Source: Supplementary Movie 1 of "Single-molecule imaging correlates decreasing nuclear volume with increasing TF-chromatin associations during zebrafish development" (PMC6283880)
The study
The authors adapt reflected light-sheet microscopy (a light sheet about 3 µm thick) to living zebrafish embryos and track two tagged transcription factors, TBP and Sox19b, between the 64-cell and oblong stages, the period around the start of the embryo's own transcription.

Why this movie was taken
It is an example of the raw imaging inside the embryo at the 64-cell stage. The embryo was injected at the 1-cell stage with mRNA for zebrafish TBP fused to mEos2, a fluorescent protein photoswitched with 405 nm light and excited at 561 nm. eGFP-Lap2β mRNA was co-injected to mark the nuclear envelope. Single greyscale panel, apparently the mEos2 signal. White lines, drawn on, mark the outline of the nucleus (closed shape, left) and the surface of the animal cap (line at right). Integration time 50 ms, 20 frames per second; 101 frames, so about 5 s if every frame was kept. No clock. Scale bar 10 µm.

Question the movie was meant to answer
What mEos2-TBP signal can be detected inside the embryo at this stage, where is it relative to the nucleus, and how does it behave from frame to frame?

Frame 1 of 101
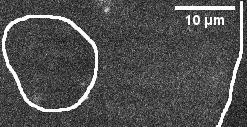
This is a blastomere of a 64-cell zebrafish embryo, still dividing roughly every 15 minutes on maternal supplies, with its own genome largely silent. TBP is the core promoter factor that helps recruit RNA polymerase II. Here the injected mRNA is translated in the cytoplasm, and the mEos2-TBP it yields must be imported before it can search the chromatin. The experiment asks whether individual molecules already engage DNA this early. Within a 50 ms exposure, a freely diffusing molecule smears into background, whereas one held on chromatin stays put long enough to form a spot. Only photoswitched mEos2 is seen, so visible molecules are a sparse sample of the pool.

The cell appears to be in interphase, since the outlined nucleus is a single rounded compartment about 16 µm across, lying some 24 µm beneath the animal cap surface. Little TBP is resolved at this instant: the nuclear interior is near noise level, with weak, hazy signals close to its lower margins that could be slow molecules, perhaps out of focus. The clearest spot lies in the cytoplasm, where chromatin binding cannot explain it; an aggregate or autofluorescent yolk granule is plausible. One frame cannot distinguish binding from noise, so persistence and abrupt disappearance will be the tests.

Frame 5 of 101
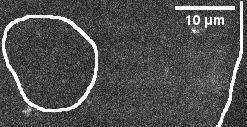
Within about 0.2 s, mEos2-TBP shows up inside the nucleus as a few short-lived spots, the first hint that some molecules slow down or are held there. The haze near the nucleus's lower margin sharpened into a compact spot, lasted through frame 4, then was gone. It wandered by roughly half a micron between exposures, so it may be slowly mobile rather than firmly bound. A fainter spot deeper in the nucleus kept its place over two exposures, a better candidate for chromatin binding, while others lasted one frame. Unbinding, bleaching, blinking or drifting out of the sheet could each end a spot.

The signal now just outside the envelope need not be an exported molecule, as haze was already there while the nuclear spot remained. The cytoplasmic spot I suspected was an aggregate or yolk granule faded within a few frames, and another appeared nearer the animal cap; mobile mEos2-TBP now seems likelier. Spot formation alone therefore does not prove DNA binding.

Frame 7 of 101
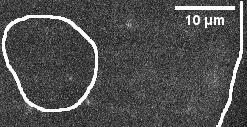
MEos2-TBP keeps turning over on the scale of one or two 50 ms exposures, as expected if most molecules are mobile and only briefly slow enough to be resolved. The bright signal near the animal cap and the one just outside the nucleus both faded to faint haze within one exposure, so neither behaves like a fixed granule. Diffusion or movement out of the thin light sheet fits, though blinking or bleaching is possible.

Inside the nucleus, a diffuse patch was followed by a small, compact spot. This could be one molecule slowing as it catches chromatin, but they lie about 1.1 µm apart and may be two molecules. The new spot is nearly 3 µm from the earlier binding candidate, so it does not extend that dwell. It does lie within about 0.2 µm of where a haze stood for one exposure 0.2 s before, but that site was dark in between, so a return cannot be told from a second molecule; a single exposure cannot establish binding.

A weak signal just outside the envelope brightened in place, and a new hazy one appeared in the cytoplasm. The broad glow beneath the cap surface persists, probably unresolved mobile TBP or out-of-focus background.

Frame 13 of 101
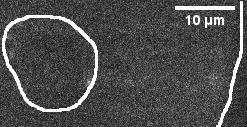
Nuclear mEos2-TBP still shows no firm binding in this 0.3 s. The compact spot from frame 7 was gone one exposure later, and the nucleus then stayed near noise level for about 0.15 s. Of two faint spots in frame 12, one lasted a single exposure; the other, near the margin, was already dimly present 50 ms earlier within about 0.1 µm and was gone by frame 13. That favours transient slowing or contacts of about 0.1 s at most, although the visible sample is sparse. The newest nuclear signal lies against the envelope facing the animal cap. It could be TBP at a pore or on peripheral chromatin, or a molecule just outside, since the drawn outline hides the boundary.

The cytoplasm gives the clearest motion. A hazy signal shifted by roughly 0.5–1 µm per exposure, vanished, and a brighter one appeared about 3.5 µm away, nearer the nucleus, for two exposures. It may be the same particle, but the gap prevents linking them. Their broad, irregular shapes suit motion blur or defocus.

The glow beneath the cap fluctuates but keeps its place, which now favours a stationary, out-of-focus source over freely mobile TBP.

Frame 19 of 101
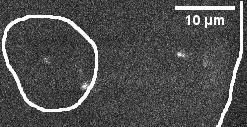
One mEos2-TBP molecule probably now makes the first convincing hold in the nucleus. A compact spot at the nuclear margin facing away from the animal cap stays in place, within roughly 0.15 µm, for three exposures (about 150 ms, frames 15–17), with perhaps a faint trace at the same site in frame 14. Free diffusion would smear it, so chromatin binding fits best, though tethering at a pore or the envelope remains possible. A broader haze then lies against the envelope about 0.8 µm away and is gone by frame 19, perhaps after release. Another compact spot lay 3 µm away in frame 14; if the faint trace at the margin is real, the two were present together and it was not the same molecule arriving.

Most other nuclear signals stay mobile or brief. One haze sharpens into a spot for a single exposure; another signal, deeper inside, shifts about 1 µm in 50 ms. The bright spot now at the cap-facing margin is too new to judge, as is the elongated cytoplasmic one.

The subsurface glow keeps its place and brightness. A separate haze about 3 µm from it, seen in frames 18 and 19, probably comes from mobile or out-of-focus TBP.

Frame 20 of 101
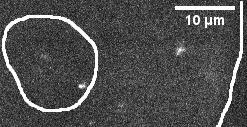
The mEos2-TBP molecule at the cap-facing nuclear margin has probably moved inward and slowed. Its spot lies about 0.5 µm deeper in the nucleus than one exposure earlier and is more compact, now roughly 1 µm inside the envelope. If this is one molecule, that step is too large for a fixed pore tether, and larger than chromatin would be expected to move in 50 ms, so it was not held throughout. The sharper spot could mark the start of a chromatin contact, but only staying in place over the next exposures would show that. Recent import is possible, though entry was not seen.

The signal deeper in the nucleus fades and shifts about 0.7 µm, consistent with mobile TBP drifting out of focus. The bright cytoplasmic signal moves a similar distance, broadens and changes its direction of elongation, as expected for wandering rather than a fixed granule. It stays visible without any chromatin to bind, so brightness over two exposures is not evidence of DNA binding.

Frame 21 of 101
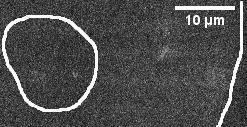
The mEos2-TBP molecule that had seemed to slow just inside the cap-facing envelope fails the persistence test. Its compact spot is gone after one exposure, so frame 20 supports at most a brief chromatin contact. A much fainter, small signal now lies about 2.3 µm away within the nucleus. It could be the same molecule after release, but covering that distance in 50 ms would need nearly free diffusion, which should smear the signal, so a second molecule is equally plausible. Bleaching, blinking or escape from the light sheet could also have ended the first spot.

In the cytoplasm, the bright signal is replaced by a dim, elongated haze about 2.5 µm nearer the nucleus. If it is the same particle, it has sped up and blurred or left focus, as mobile TBP could; one step toward the nucleus does not show directed transport. The weak signals just outside the envelope have also faded, while the subsurface glow persists. No nuclear spot now shows a hold.

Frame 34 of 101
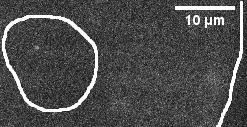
MEos2-TBP now lingers longer in the nucleus than at any time so far, but only as a weak signal. A dim patch about 2 µm inside the envelope, on the side facing away from the animal cap, is present in every exposure from frame 27 to 33 (about 0.35 s), stays within roughly 0.5 µm, and is absent before and after. A slow or chromatin-bound molecule slightly out of focus would fit, though several molecules visiting one region in turn could look alike.

Sharper nuclear spots stay for two exposures at most. One beside that patch holds within about 0.3 µm in frames 31–32, and two others do much the same in frames 22–23 and 26–27. The brightest is stretched in frame 30 and about 1.1 µm away in frame 31, as expected for a moving molecule. At the cap-facing margin a spot appears in frame 24 within about 0.2 µm of the molecule lost after frame 20; blinking, rebinding or a second molecule could explain this. The small spot now seen is too new to judge.

In the cytoplasm, a bright spot just outside the envelope lasts four exposures, frames 26–29 (about 0.2 s), wandering by 0.2–0.6 µm. Lasting that long therefore does not require chromatin.

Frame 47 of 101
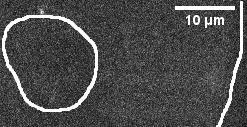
MEos2-TBP keeps visiting the nucleus without a secure hold on chromatin over this 0.65 s. The small spot from frame 34 is gone one exposure later, so any contact there was brief. The brightest, most compact nuclear signal follows in frame 41, roughly 1.7 µm away, and is seen in that exposure alone, so it may be another molecule slowing for less than 0.1 s. A weaker signal about 2 µm inside the nuclear margin is steadier: it keeps its place within about 0.3 µm through frames 45, 46 and 47, sharpening in the middle exposure. A dwell of 0.15 s would suit a slow or bound molecule just above or below focus, but the signal is close to noise.

Outside the nucleus, a haze a few microns from the cap-facing envelope is seen in frame 43, nearly fades in frame 44, and is a smaller spot within about 0.5 µm in frame 45, then disappears. TBP can thus seem to linger for over 0.1 s without chromatin, perhaps slowed by cytoplasmic structures, though two molecules are possible. Another bright spot sits just outside the envelope in frames 46 and 47, shifting about 0.4 µm; import or export is only a guess.

The subsurface glow keeps its place, again favouring a largely stationary source.

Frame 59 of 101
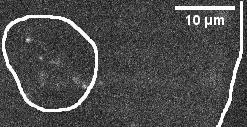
Several mEos2-TBP molecules now occupy the imaged part of the nucleus at once, but they look more like a searching population than one bound to chromatin. The nucleus is nearly empty in frame 51, shows two clear signals in frame 53 and about half a dozen by frame 59, mostly hazy with a couple of compact spots. Chance entry into the light sheet or fresh photoswitching could raise the count, so import is not shown.

Pauses of two exposures, about 0.1 s, are now common inside: four signals repeat within 0.1–0.3 µm, in frames 52–53, 54–55, 56–57 and 58–59, and none lasts a third exposure. The brighter compact spot in frame 59 is the last of these; it may have arrived from a haze about 1.3 µm away in frame 57. Short chromatin contacts would fit.

The cytoplasm does the same. A bright, compact spot about 2 µm outside the cap-facing envelope holds within 0.1 µm in frames 50–51, then vanishes. The spot beside the envelope is absent in frames 48–49, then returns within about 0.5 µm and stays for three exposures, suggesting blinking, a return or a second molecule. Neither brightness, sharpness nor a 0.1 s pause therefore identifies DNA binding.

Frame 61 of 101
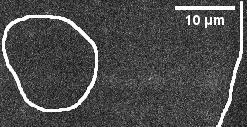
The crowd of mEos2-TBP molecules in the nucleus proves fleeting, going from about half a dozen signals to noise level within two exposures, or about 0.1 s. This supports reading them as mobile or only briefly held molecules: both compact spots seen in the nuclear interior in frame 59 are gone one exposure later, so the pause of the brighter one ended at about 0.1 s and the smaller shows no hold on chromatin.

In frame 60 one irregular patch lies between the smaller of those spots and a neighbouring haze, roughly 1.3–1.5 µm from each. It could be either molecule smeared as it moved, or a new one. A faint haze about 1 µm from the earlier spot at the cap-facing margin allows a similar step, but both signals have vanished by frame 61.

So many losses at once could come from fast molecules crossing the sheet, or from a group photoswitched together and then bleached. Export is not indicated: only weak, diffuse signals appear in the cytoplasm, the clearest about 9 µm from the envelope.

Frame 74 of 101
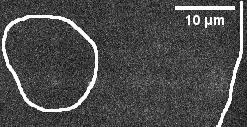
MEos2-TBP visits the nucleus in short bursts, and again nothing dwells for long. Near the margin facing away from the animal cap a compact spot in frame 62 is about 0.8 µm away in frame 63 and gone in frame 64, so it moves rather than holds.

In frame 65 one bright and at least two weaker signals occupy the interior; in frame 66 two others stand nearly 2 µm or more away, and by frame 67 the spots are lost. The sharpest burst comes in frame 71, when three compact spots lie several microns apart, each 2–5 µm inside the envelope. One exposure later only faint traces remain near two of them. Spots that compact mean molecules slow enough to resolve, so three may have touched chromatin for about 50–100 ms, but simultaneous photoswitching and bleaching could also time such a flash.

The steadiest molecule is cytoplasmic. A signal about 3 µm beneath the cap surface brightens in place from frame 63 and holds within about 0.1 µm through frames 64–65, then vanishes, so a 0.1 s pause again needs no DNA. Later signals lie just outside the envelope on opposite sides, without visible crossing. The nucleus ends almost empty, with one weak haze inside and a signal on the cap-facing envelope since frame 73, where import is only a guess.

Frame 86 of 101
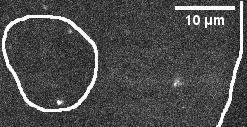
One mEos2-TBP molecule may now be settling near the lateral margin of the nucleus. A faint signal at that envelope in frame 82 becomes a bright spot against it in frame 83; by frame 84 the spot lies about 0.6 µm further inside, and it then stays within about 0.3 µm through frames 84, 85 and 86, at least 0.15 s. A molecule moving inward and catching peripheral chromatin would fit. So would slow movement into focus, and import is not shown, because the drawn outline hides the boundary and no crossing is seen.

The weak haze inside the nucleus in frame 74 lasts longer than I expected, staying within about 0.4 µm through frame 78, roughly 0.2 s. It may be TBP bound above or below focus, although it is close to noise. By frame 80 a similar haze lies about 1.5 µm away, perhaps after release.

The other nuclear spots do not hold their places. In the cytoplasm, a compact spot over 10 µm from the envelope is gone within 0.1 s, and an irregular one appears later, so sharpness remains weaker evidence of binding than persistence.

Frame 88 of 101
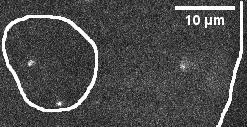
The mEos2-TBP molecule near the lateral nuclear margin passes the persistence test and is now the strongest binding candidate so far. Its compact spot stays within about 0.3 µm through five consecutive exposures, frames 84–88, an apparent dwell of 0.25 s, or 0.3 s if the spot against the envelope in frame 83 was the same molecule. That is longer than the hold seen by frame 19 and much clearer than the dim patch of frames 27–33. Lying about 1 µm inside the envelope, it fits peripheral chromatin better than a pore, though a nonspecific DNA contact or other nuclear tether would look similar. It dims slightly by frame 88.

The weaker molecule near the cap-facing margin is lost after one exposure, while another appears on the far side of the nucleus, too new to judge.

In the cytoplasm, a broad signal stays nearly in place through frame 87, then one appears about 3 µm away. Haze already lay there while the first was visible, so a second molecule coming into focus is likelier than a jump. The closest cytoplasmic match to the nuclear dwell remains the spot of frames 26–29, which lasted 0.2 s but wandered more.

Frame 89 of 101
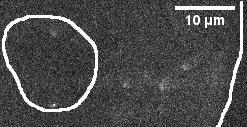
The mEos2-TBP molecule near the lateral nuclear margin, the strongest binding candidate, appears to have lost its hold, capping that dwell at 0.25–0.3 s. The old site is now empty, and a smaller compact spot lies roughly 0.9 µm away along the margin. Chromatin would not be expected to carry a bound molecule that far in 50 ms, so the protein probably unbound and paused again nearby, or bleached while a second molecule appeared. A faint haze beside the new spot, on the side away from the old site, could be motion during the exposure or a neighbour. The earlier dwell still fits a brief chromatin contact, but not a stable one: in mouse embryonic stem cells, specific TBP binding lasts over a minute on average (PMC6037474).

The molecule on the far side of the nucleus is lost after one exposure. A new weak haze over 6 µm away is probably another TBP.

In the cytoplasm, the signal nearest the cap dims but stays within about 0.4 µm, while weaker ones appear between it and the nucleus, so pausing without chromatin continues.

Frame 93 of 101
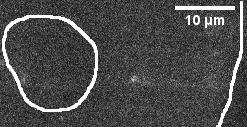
MEos2-TBP loses its last visible contact in this part of the nucleus: the spot that paused along the lateral margin is gone one exposure later, so any rebinding after the 0.25–0.3 s dwell was brief. The interior then stays near noise for about 0.15 s. All the cytoplasmic signals seen in frame 89, apart from the subsurface glow, are also lost by frame 90, so release from DNA need not explain the nuclear loss. Molecules photoswitched together and then bleached, or mobile TBP leaving the sheet, would empty both compartments.

The clearest molecule is now cytoplasmic, between 6 and 7 µm from the cap-facing envelope. A streak nearly 2 µm long in frame 91, probably motion during the exposure, becomes a rounder haze about 0.7 µm away, then sharpens within roughly 0.2 µm by frame 93. It probably slowed without chromatin, though it remains broader than the best nuclear spot. A new weak haze at the nuclear margin facing away from the cap is too faint to call binding or import.

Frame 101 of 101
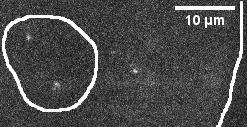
MEos2-TBP ends the movie as it began, mostly mobile and only briefly held. The marginal haze from frame 93 brightens about 0.75 µm away in frame 94, but is broad and gone one exposure later, so slow movement through focus fits better than firm binding. The nucleus is then nearly empty until frame 98, when a weak spot appears for one exposure.

By frame 100 two molecules are visible inside. One keeps its place within about 0.1 µm into frame 101. About 3 µm inside the envelope, it fits chromatin contact better than a pore, but the movie ends before its dwell can be judged. The other, smeared in frame 100, shifts about 0.4 µm and stays diffuse, probably moving slowly.

In the cytoplasm, the interval's sharpest spot lies just outside the envelope in frame 98. A fainter one 1.6 µm away then holds within about 0.2 µm through frames 99–101, a 0.15 s pause without chromatin. Another compact one appears in frame 101.

Across these 5 s, TBP is detected in both compartments. The clearest nuclear hold lasted 0.25–0.3 s and a dimmer one about 0.35 s, which suggests transient chromatin binding but does not prove promoter engagement.

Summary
In this 64-cell blastomere, mEos2-TBP made from injected mRNA occurs in both cytoplasm and nucleus. TBP has to enter the nucleus to search chromatin for promoters, and fast molecules smear into background during 50 ms exposures, so the spots report mainly slow or held molecules within a sparse photoswitched sample. For most of the 5 s, TBP behaved as a mobile population, with signals lasting one or two exposures, shifting by 0.5–1 µm or vanishing. By 0.9 s (frame 19), one molecule had held its place for about 0.15 s at the nuclear margin. A dim patch then stayed in one place for about 0.35 s (frames 27–33). About half a dozen nuclear signals at 2.9 s (frame 59) were lost within 0.1 s, and a burst of three compact spots (frame 71) almost vanished in one exposure. The clearest hold, about 1 µm inside the envelope, lasted 0.25–0.3 s (frames 83–88) and was over by 4.4 s, probably through unbinding or bleaching. At 5 s another nuclear spot had kept its place for two exposures when the movie stopped. Import was never directly seen.

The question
The movie answers this partly. It clearly shows sparse, discrete mEos2-TBP signals inside and outside the nucleus (frames 19, 59, 86 and 101), about four times denser per area inside, and their rapid turnover (frames 19–21 and 59–61). Most therefore look mobile, out of focus or only briefly slowed. A few nuclear spots stay within 0.15–0.3 µm for 0.15–0.3 s (frames 15–17 and 84–88), which suggests transient chromatin binding. It does not prove binding. Repeats within about 0.4 µm in two or more exposures are no commoner in the nucleus (about one signal in eight) than in the cytoplasm (about one in six). Bleaching, blinking or leaving the sheet can end a spot, and no DNA or promoter is marked. True residence times and the bound fraction cannot be obtained from this one short movie.

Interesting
First, cytoplasmic TBP sometimes pauses, for 0.1–0.15 s (frames 50–51, 63–65 and 99–101) and once for 0.2 s while wandering up to 0.6 µm per exposure (frames 26–29). Crowding, import receptors or membranes could slow it, though autofluorescence could contribute. I am fairly sure of the pauses, unsure of the cause. Free mEos2, uninjected embryos and labelled membranes would separate these.

Second, resolved TBP is already concentrated in the nucleus: about 0.7 spots per 100 µm² per exposure against 0.17 in the cytoplasm, although single exposures are often nearly empty (frames 1 and 47). In the study's oblong-stage TBP movie, taken at the same exposure and frame rate nearer the surface, nuclear spots are about seven times denser still, and some stay put for 0.55 s. Weak retention, incomplete import or less TBP made so far could explain the sparse early nucleus. In zebrafish, excess histones outcompete transcription factors for DNA before genome activation (PMC5451213), and import becomes more efficient as nuclear pores mature (PMC13079308). I am confident of the enrichment of spots but not of total protein, because fast molecules are invisible, and depth and photoswitching may differ between movies. Ensemble nuclear-to-cytoplasmic ratios through the cycle, with import blocked as a control, would test it.

Third, the two clearest compact holds were near the envelope. Peripheral chromatin might be more accessible to TBP, or pores might tether it. Confidence is very low: chance could place two holds there, and the dimmer, longer signals (frames 27–33 and 74–78) and the last candidate lay deeper. Mapping dwell times by depth in many nuclei, with labelled DNA and a DNA-binding mutant, would decide.

